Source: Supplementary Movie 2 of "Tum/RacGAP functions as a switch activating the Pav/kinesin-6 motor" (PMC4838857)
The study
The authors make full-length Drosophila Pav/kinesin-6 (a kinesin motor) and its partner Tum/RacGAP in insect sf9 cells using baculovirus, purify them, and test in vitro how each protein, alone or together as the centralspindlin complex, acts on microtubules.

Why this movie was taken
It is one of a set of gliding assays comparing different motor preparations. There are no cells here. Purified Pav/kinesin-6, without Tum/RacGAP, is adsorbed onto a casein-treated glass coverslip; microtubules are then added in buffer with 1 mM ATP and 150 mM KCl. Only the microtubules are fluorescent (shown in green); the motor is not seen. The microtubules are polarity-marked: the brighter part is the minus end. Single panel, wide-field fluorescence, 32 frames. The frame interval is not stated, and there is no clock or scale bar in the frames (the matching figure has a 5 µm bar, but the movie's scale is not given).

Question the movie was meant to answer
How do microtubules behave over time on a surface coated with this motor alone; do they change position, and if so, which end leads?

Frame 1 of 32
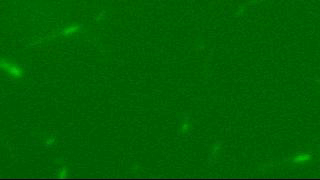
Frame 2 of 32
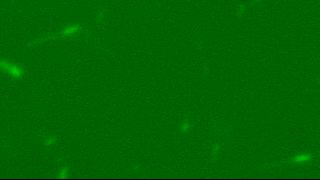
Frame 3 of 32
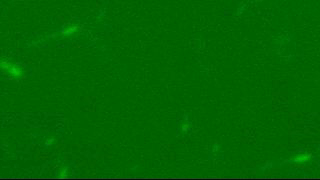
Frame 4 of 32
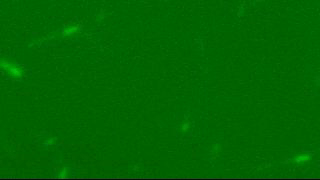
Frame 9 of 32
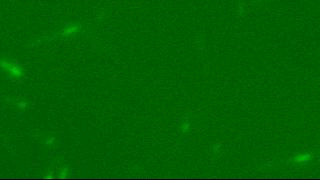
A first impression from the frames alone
Pav surface accumulates microtubules with almost no release and no sustained gliding. In the frames, the well-resolved filaments present at frame 1 are still at their sites at frame 32. About ten more appear from frame 9 onward, and no clearly settled bright one leaves. The polarity-marked filaments show no net axial travel beyond a small shared drift. Active plus-end-directed heads fixed to glass should drive the bright minus end forward, and ZEN-4 or truncated MKLP1 alone reportedly do so. Inference: full-length Pav without Tum grips microtubules in ATP and 150 mM KCl but does not step productively, either through autoinhibition or because it needs Tum to couple its heads. Lost activity in the preparation and non-specific sticking remain open.

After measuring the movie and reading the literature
Kinesin-6 alone holds microtubules without moving them
On glass coated with the fly motor Pav alone, microtubules keep landing, stay put and do not glide (0 of 12 tracked moved), which is what the source paper itself reports and explains by the missing partner protein Tum.

A plus-end-directed kinesin fixed to glass should push a microtubule with its minus end first. In this movie of Pav/kinesin-6 without Tum, 0 of 12 tracked filaments move, by a tracker that recovers injected motion from 0.3 to 8 px per frame. The three brightest point in different directions yet shift together; after that shared drift at most 0.12 px is left. A few fainter or edge-cut ones shift 1.5-2.8 px in total, and one swings around its bright end, but none travels. Meanwhile microtubules accumulate: ten arrive, none of 11 initial sites was seen to empty, and an automatic test finds 0 losses in 478 site-frames. Three single-frame visitors did leave. The first reader's observation is right.

What cannot be tested comes next. No movie shows motor-free casein glass, another nucleotide or tail-deleted Pav, so neither the grip nor the cause of inactivity is seen. Moreover, most filaments in the movies with added Tum or Tum1-65 also sit still (9 of 12 and 14 of 17), and Movie 2 by itself is not statistically different from them (p=0.22, 0.25). Only with the antibody-lifted movie added (0 of 62) does Pav alone differ from all three Tum-containing movies, and that pools two surfaces, with one movie per condition. 

The stronger evidence is the paper's: zero velocity against 0.06-0.10 um/s, a sevenfold lower ATPase, and rescue by Tum or its first 65 residues. Rescue argues against dead protein. Self-inhibition is what the authors propose, untested by a tail deletion. The reader's alternative, that Tum couples the heads, fits poorly with truncated ZEN-4/MKLP1, which moves without CYK4 and is slowed by it; the ZEN-4 gliding was at 25 mM KCl, so it does not show that full-length Pav should move. The authors draw the tail, not the heads, at the microtubule. The DDS/Pluronic movie without antibody held none, which argues against sticking for that surface only.

The paper states both halves outright, citing this movie: Pav "does not move MTs ... although it bound increasing numbers of MTs over time", and Fig. 3b shows the same field. What is added is a bound on release and displacement in one movie. The finding is real, already reported and largely explained, so it scores low.

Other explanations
1) Non-specific sticking of microtubules to casein glass or to non-motor protein as main cause of retention: about 15%. For: 9/12 and 14/17 tracks in Movies 3 and 4 do not move either, and no motor-free casein movie exists. Against: Movie 7 on DDS/Pluronic with antibody also holds filaments while Movie 5, the same surface without antibody, held 0; Movie 5 used centralspindlin, not Pav, so it tests only that surface. 
2) Heads stuck or badly oriented on the glass, tail gripping the microtubule: about 10%. For: the authors' own drawing; Pav bundles microtubules, so may have a second binding site. Against: antibody lifting, 0 of 50 moving, though this does not prove the heads are free.
3) Dead or denatured preparation: <5%. Against: add-back rescue and residual ATPase. Whether the same batch was used is not stated.
4) Tum needed to couple the two heads (the reader's alternative): about 5%. Against: passages of PMC4395295 and PMC7876049 report that tail-less dimers move without CYK4, that CYK4 slows them by keeping the two heads from acting on one microtubule, and that a monomer also moves. These are ZEN-4/MKLP1, not Pav.
5) Recording artefact: <3%. Against: injection test, no duplicate frames, drift measured. 
Rivals 1 and 2 can coexist with an inactive motor.

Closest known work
PMC4838857 (source, opened): same observation, same explanation. Left as new: only the bounds on release and displacement measured here.
PMC4395295 (nearest independent paper, passages opened): ZEN-4 1-585 alone glides microtubules at 180 nm/s; a CYK-4 fragment slows it to 30 nm/s. Differs: C. elegans, truncated, antibody-held, 25 mM KCl instead of 150 mM; opposite effect of the partner.
PMC7876049 (passages opened): MKLP1 dimer moves beads and microtubules without CYK4 and slower with it.
PMC9581516 (passages opened): truncated MKLP1 is mostly static as single molecules, yet teams drive slow gliding; cites the source paper for possible tail autoinhibition.

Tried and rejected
Slow minus-end-first gliding under drift: residual <=0.12 px for the three brightest filaments. Right-edge kymograph shift as gliding: a cut-off filament, 2.8 px. First tracker (9 px link limit) missed fast filaments in Movie 1 and was replaced. Apparent track losses in Movie 7 came with roughly 40% dimming under a fixed threshold; the site test kept 36/36 and 15/16 there. The site test was meant to compare release between movies, but in Movies 1, 3 and 4 a site vacated by gliding counts as lost (kept at start 6/15, 4/8, 13/18), so it cannot compare release and is not used so. Tail angles of the upper-left and lower-right filaments were noise or contaminated by neighbours. Short tracks on the bottom border are artefacts.

